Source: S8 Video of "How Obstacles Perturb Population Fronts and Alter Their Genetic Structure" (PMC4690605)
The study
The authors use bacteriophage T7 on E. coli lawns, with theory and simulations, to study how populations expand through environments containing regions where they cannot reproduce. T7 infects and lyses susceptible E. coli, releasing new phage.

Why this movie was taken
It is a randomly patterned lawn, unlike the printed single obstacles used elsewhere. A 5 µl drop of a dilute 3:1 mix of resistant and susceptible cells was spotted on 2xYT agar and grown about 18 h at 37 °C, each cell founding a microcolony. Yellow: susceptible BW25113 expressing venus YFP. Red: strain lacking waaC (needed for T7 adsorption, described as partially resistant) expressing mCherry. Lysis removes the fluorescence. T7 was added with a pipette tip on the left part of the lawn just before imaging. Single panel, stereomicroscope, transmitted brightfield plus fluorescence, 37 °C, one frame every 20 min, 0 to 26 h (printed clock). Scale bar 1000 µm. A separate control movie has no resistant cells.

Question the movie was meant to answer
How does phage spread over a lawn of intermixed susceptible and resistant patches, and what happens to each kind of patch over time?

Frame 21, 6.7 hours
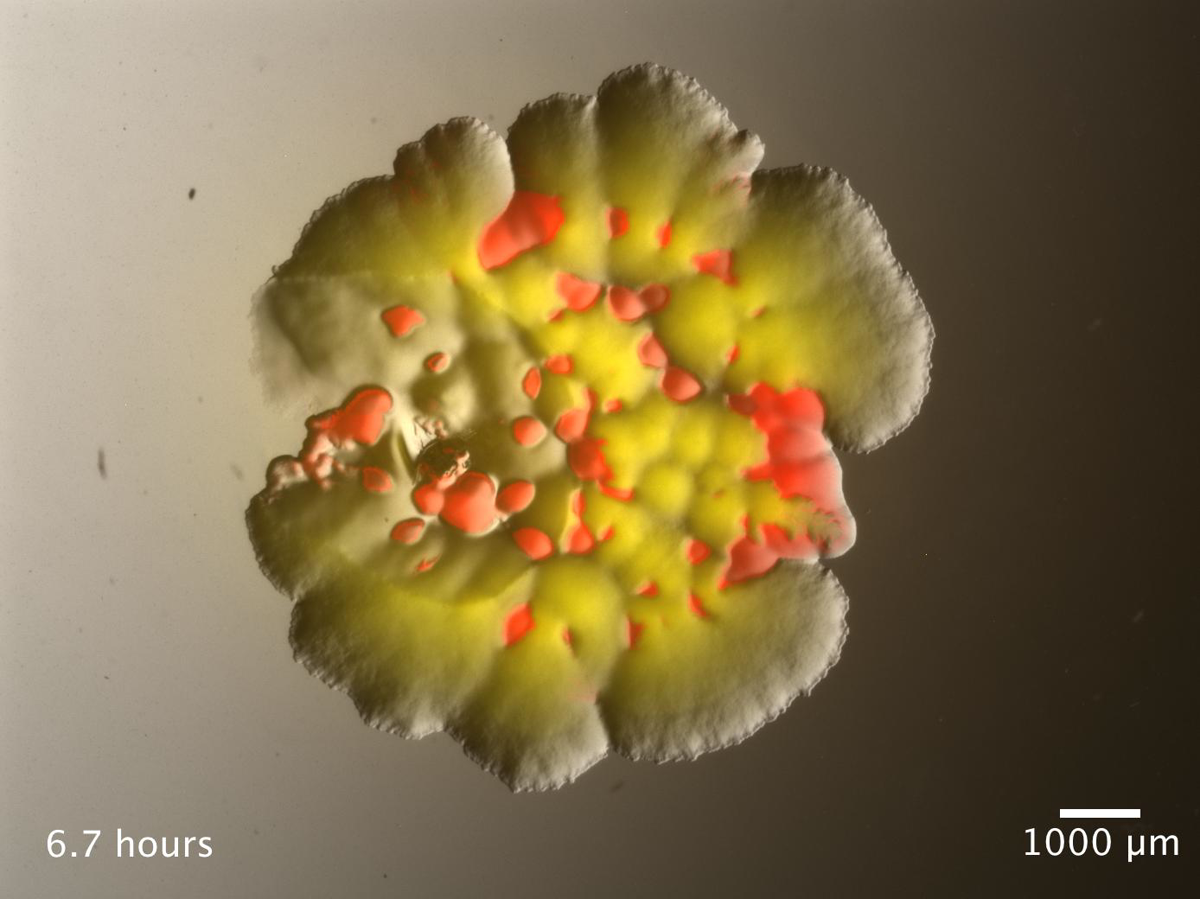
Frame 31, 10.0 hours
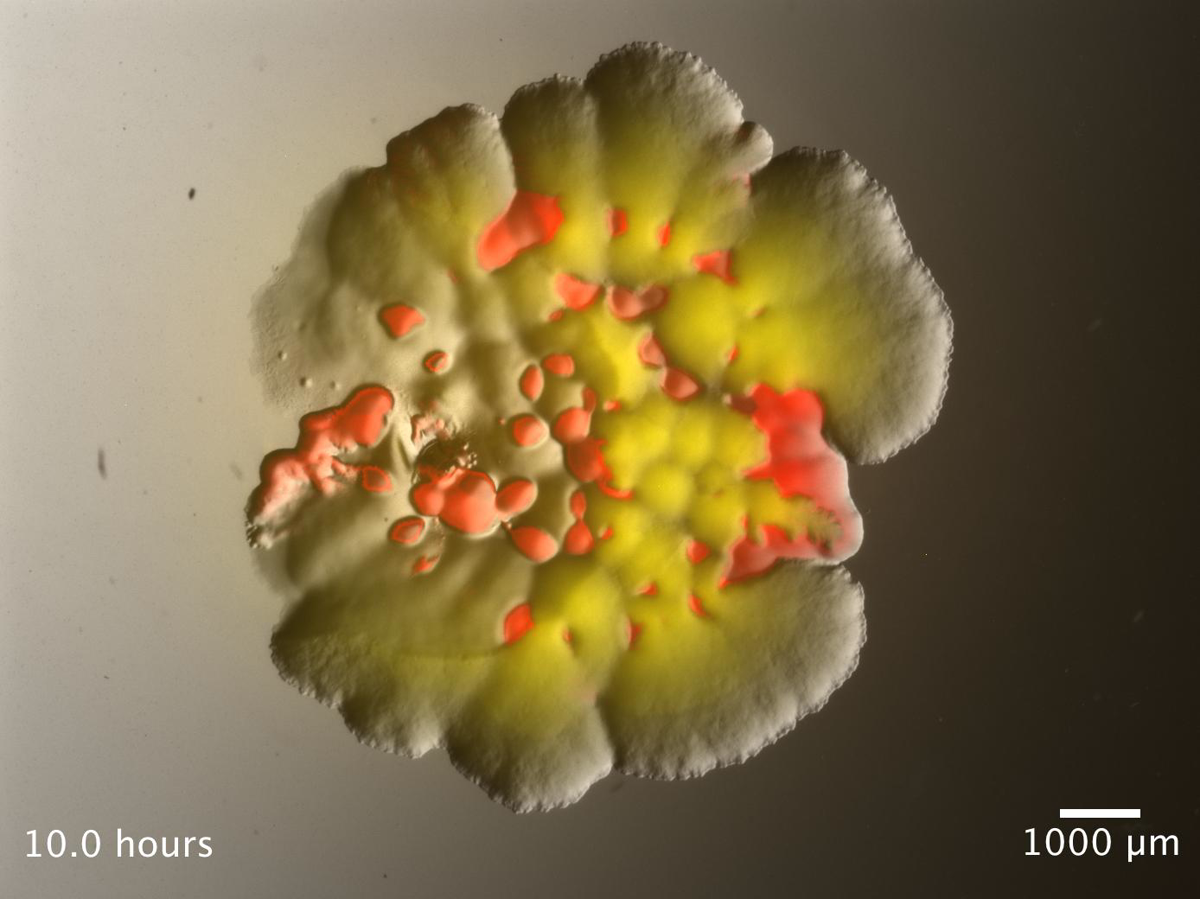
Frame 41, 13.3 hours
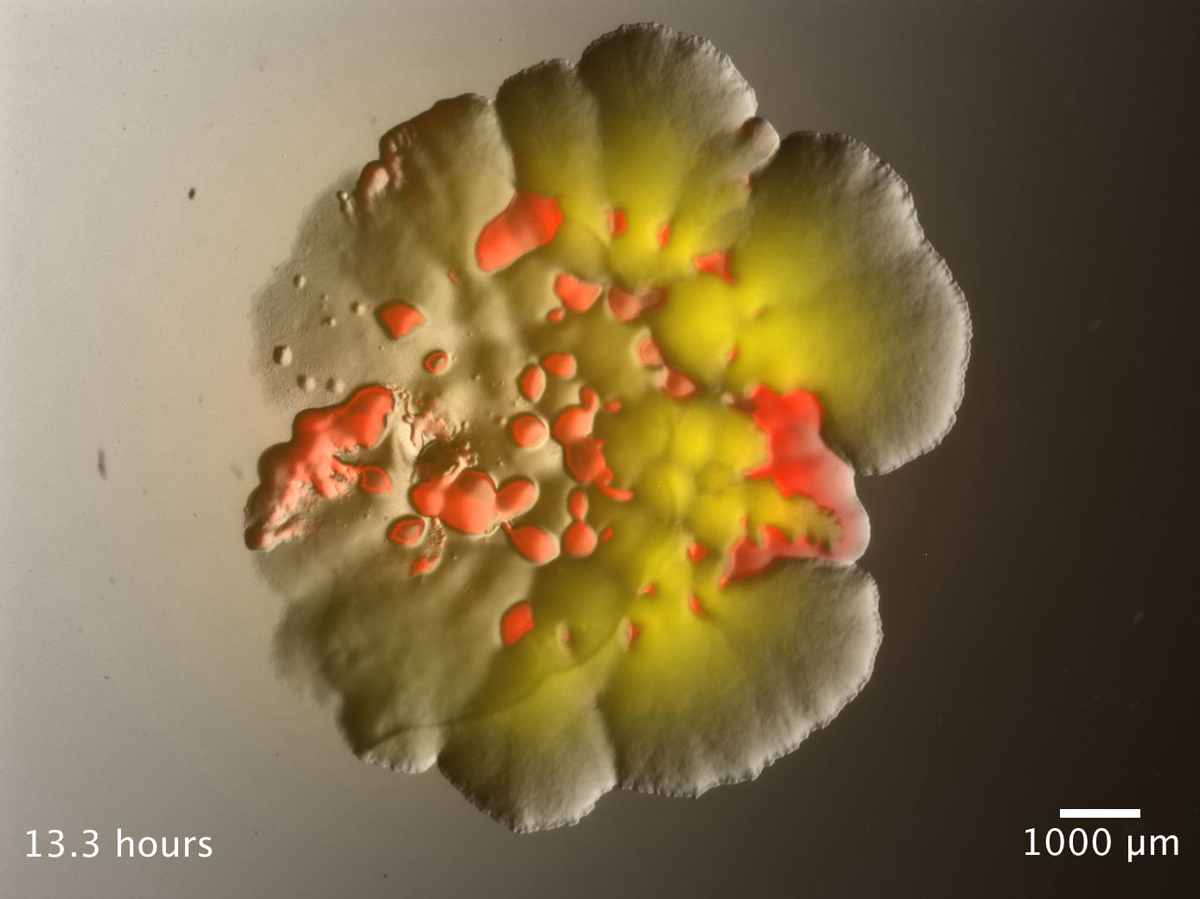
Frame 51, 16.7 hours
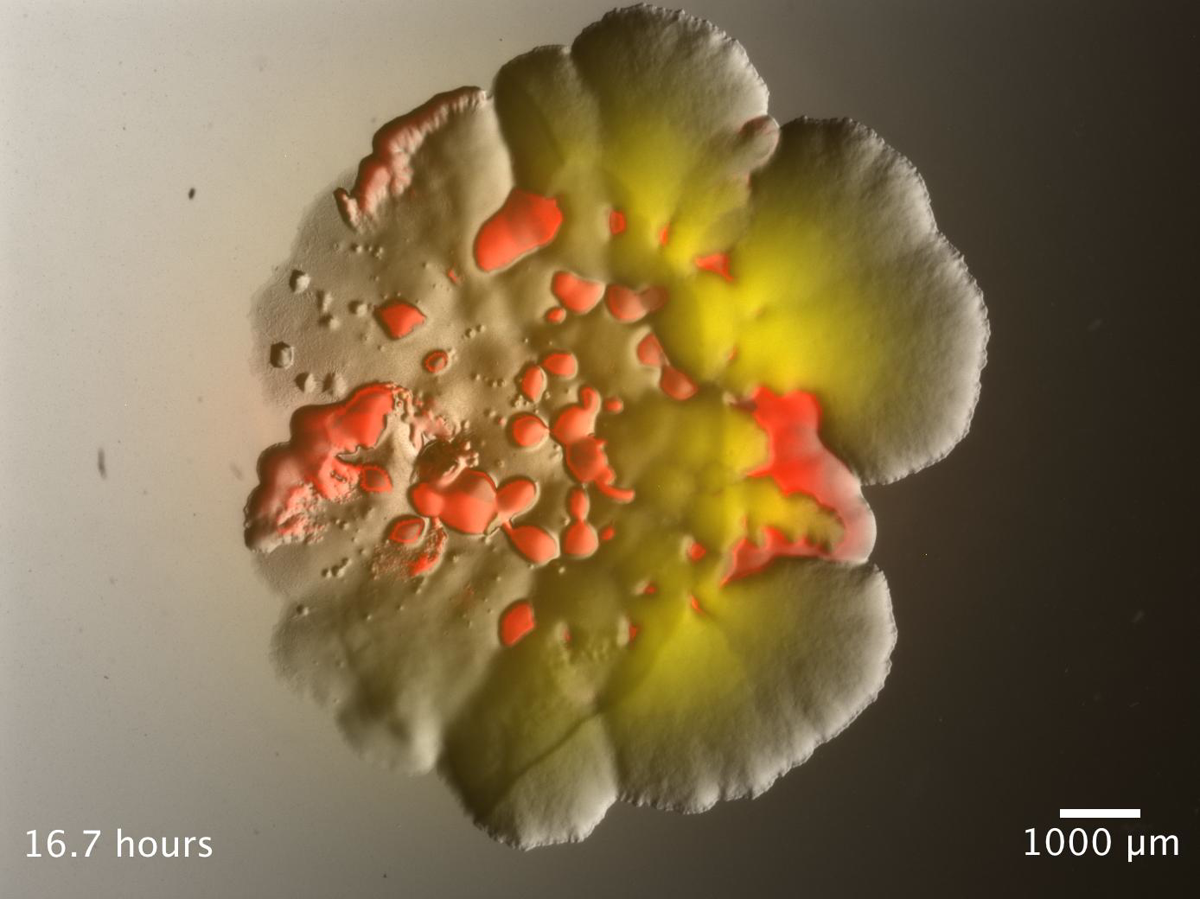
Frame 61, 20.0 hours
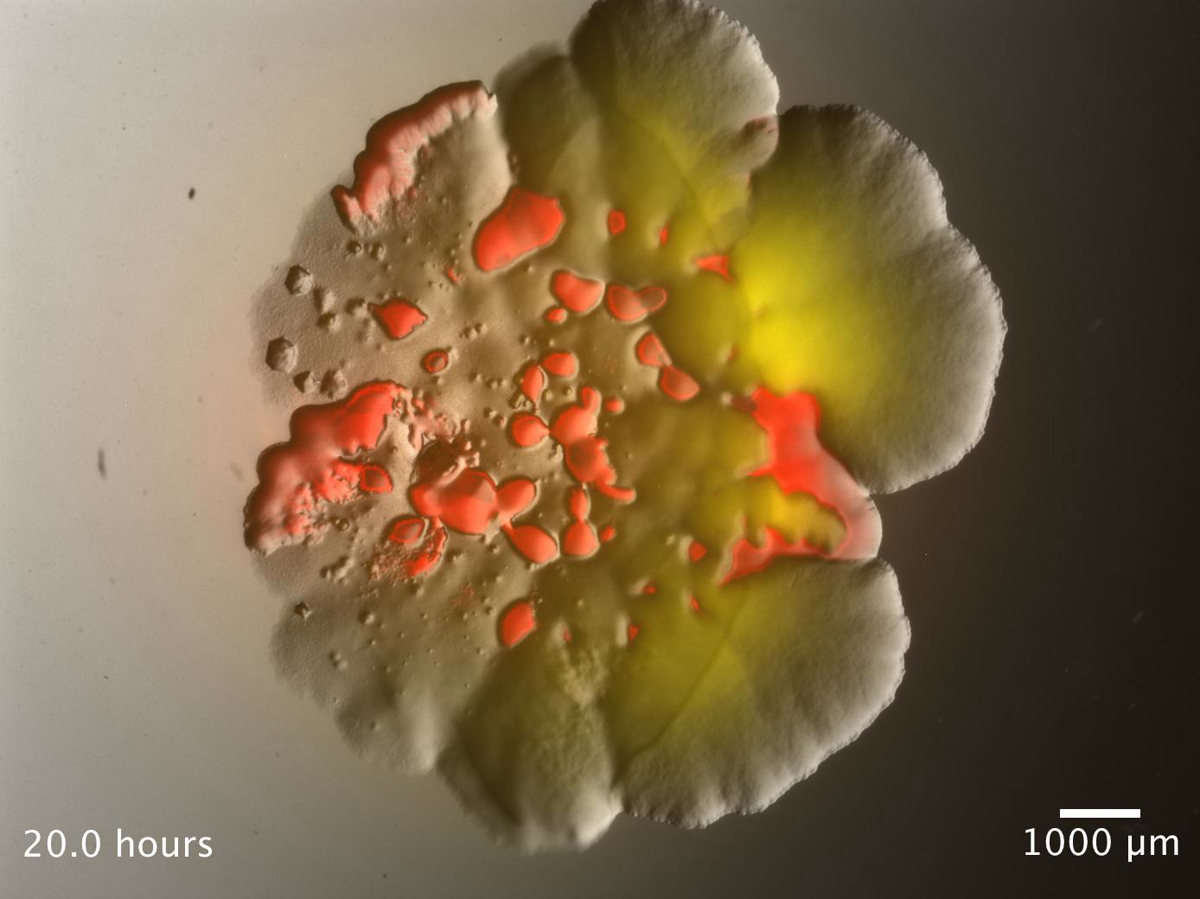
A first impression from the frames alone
Embedded resistant patches lose mCherry contrast before infection reaches them, then sharpen and brighten after neighbours lyse. Seen: the chain patches are bright and well defined early, look duller and partly obscured at about 10 to 15 h while hosts around them are still intact, and become crisp and brighter again by 20 to 26 h. The barrier's lower arm follows a similar course. This contrasts with the note that embedded patches barely change. Inference: intact neighbours may starve, deoxygenate or partly overgrow the resistant cells, and phage lysis would relieve this. Chromophore maturation needs oxygen, so recovery may reflect new oxygen and not only new cells. Changing overlap with venus light or display scaling could produce part of the effect. If real, T7 acts as a competitive release even where resistant patches do not visibly expand.

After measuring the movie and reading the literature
Resistant patches dim, then brighten around local lysis
Red phage-resistant bacterial patches enclosed in a living lawn fade over hours, some founder microcolonies more than the ones touching them, and most regain red contrast around the time phage destroys the bacteria beside them; the cause is untested.

No phage-free colony with red cells exists among the movies, and only display composites were available, so what causes the fading and recovery is untested. What is seen is firm. In the upper chain, red patches start bright, dull through about 10-16 h and later become crisp again. Core raw red in patch 7 goes 210, 170, 207 and in patch 10 232, 182, 227, while green changes less. The barrier arm fades and only partly recovers.

The strongest test compares patches at the same clock time. Between frames 45 and 61, red contrast rises in 13 of 13 patches reached by frame 39 and falls in 8 of 8 reached at frame 53 or later; the 7 between split 4 to 3. Slopes are higher after arrival in 21 of 21 patches. A 4% brightness step is an artefact but cannot produce opposite trends.

Several measurements go the other way. In 6 of 21 patches, including chain patches 7 and 10, the turn comes before the mean arrival of lysis, although their nearest sides were already lysed. In the 11 largest patches timing is not significantly linked. Side-by-side timing inside patches is weak. Rims regain a larger fraction than cores in only 3 of 5 usable masks, and those masks favour rims. The printed obstacle shows no fading, though its edge advances after lysis on 2 of 4 sides.

Is the fading real mCherry? In the chain, probably: the authors' fluorescence-only figure at 11.7 h shows these lobes dark red rather than yellow, with bright rims around several patches in the lysed zone. In small patches overlap with yellow neighbours explains much of it.

The first reader's explanation is partly supported. Renewed growth or protein production once neighbours die is the best account of recovery. But fading is not simply a neighbour effect: in 5 of 5 places chosen by eye, one lobe fades more than the lobe touching it, for example 38% lost against 9% gained at the barrier bump. Expression or plasmid state, age, thickness and bleaching all remain open. Oxygen is plausible but unmeasured.

The paper already reports that resistant patches expand through debris. What remains new is the preceding fade, its lobe-to-lobe differences and the turn around local lysis, visible in the movie and S13 Fig but not discussed in the passages read. Related work shows resistant cells reseeding after T7 and lysate speeding survivors. The deciding tests are a phage-free mixed colony and the raw images on Dryad.

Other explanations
A. Bleaching of non-growing cells, then refill. For: gradual fall from early in repeated imaging. Against: touching lobes under the same light differ, so clone-specific renewal is also needed. About 40%, compatible with the proposed recovery. Untested without an exposure control.

B. Clone-specific plasmid or expression state, or microcolony age or thickness. The mCherry is plasmid-borne with ampicillin in the agar. For: 5 of 5 chosen lobe pairs. Against: alone it does not predict a turn around local lysis; pairs were picked by eye. As a modifier of fading about 60%. Untested.

C. Overlap with yellow neighbours, then unmasking. For: small patches such as 2, 3, 30, 31 and 33 gain green before lysis and lose red as venus disappears. Against: green is nearly flat in the big chain patches and S13 Fig shows them dark red. Main cause in small patches; about 15% in the chain.

D. Illumination or scaling. A 4% step and slow late brightening exist, but early and late patches move oppositely. Under 5% as the main cause.

E. Edge refraction as neighbours sink. It may sharpen brightfield outlines; rims also appear in fluorescence only. About 10%.

F. Lysis of red cells behind the front, reported by the authors. It may keep interiors dark late, and could explain patch 21's late fall; it cannot explain fading before arrival. About 5%.

G. Outward growth filling a mask drawn on the last frame. This would inflate rim recovery. It affects the rim claim, not the whole-patch turn, which used early masks.

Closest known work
Nearest: PMC4690605 (source, opened), same movie; reports patches expanding through debris after the front. Left as new: the earlier fading, lobe-to-lobe differences, and the turn around local lysis.

PMC7311319 (opened): T7 and E. coli mixed biofilms; susceptible cells are killed and initially rare resistant cells reseed and increase. Same competitive consequence; flow biofilm, strain frequency as readout, no marker fading in the passages read.

PMC6828766 (opened): GFP/mCherry P. aeruginosa colonies with a phage-insensitive strain. Same colony setting; endpoint images, focus on survival in slow-growing centres.

PMC6037777 (opened): mCherry and GFP in E. coli biofilms level off as oxygen runs short. Supports the oxygen idea; a plateau, not fading and recovery.

PMC13196028 (opened): E. coli lysate speeds survivors' growth in well-mixed culture. Same release effect; no space.

PMC4589675 (abstract only): clonal variability in recombinant expression; a lead only.

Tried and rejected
Global illumination or scaling as the whole effect: rejected by opposite trends in early and late patches, with a real 4% step. Drift: rejected. Venus bleed-through as the cause of recovery: host-only R-G rises about 5 units by +40 frames, smaller than the chain gains. Yellow masking in the chain: not supported, accepted for several small patches. Purely environmental fading: weakened by touching lobes. A general rim-first rule: withdrawn, because fractional recovery favours the rim in only 3 of 5 masks and the masks are biased to late outlines; the patch 7 mask there was merged with patch 6, and patches 12, 16, 23 and 27 merged into one region and were dropped. Within-patch timing: weak. Literature searches found no direct match, limited to open papers and title/abstract matching. Not run: rim against core with separate masks on all patches, as the call budget was nearly spent.

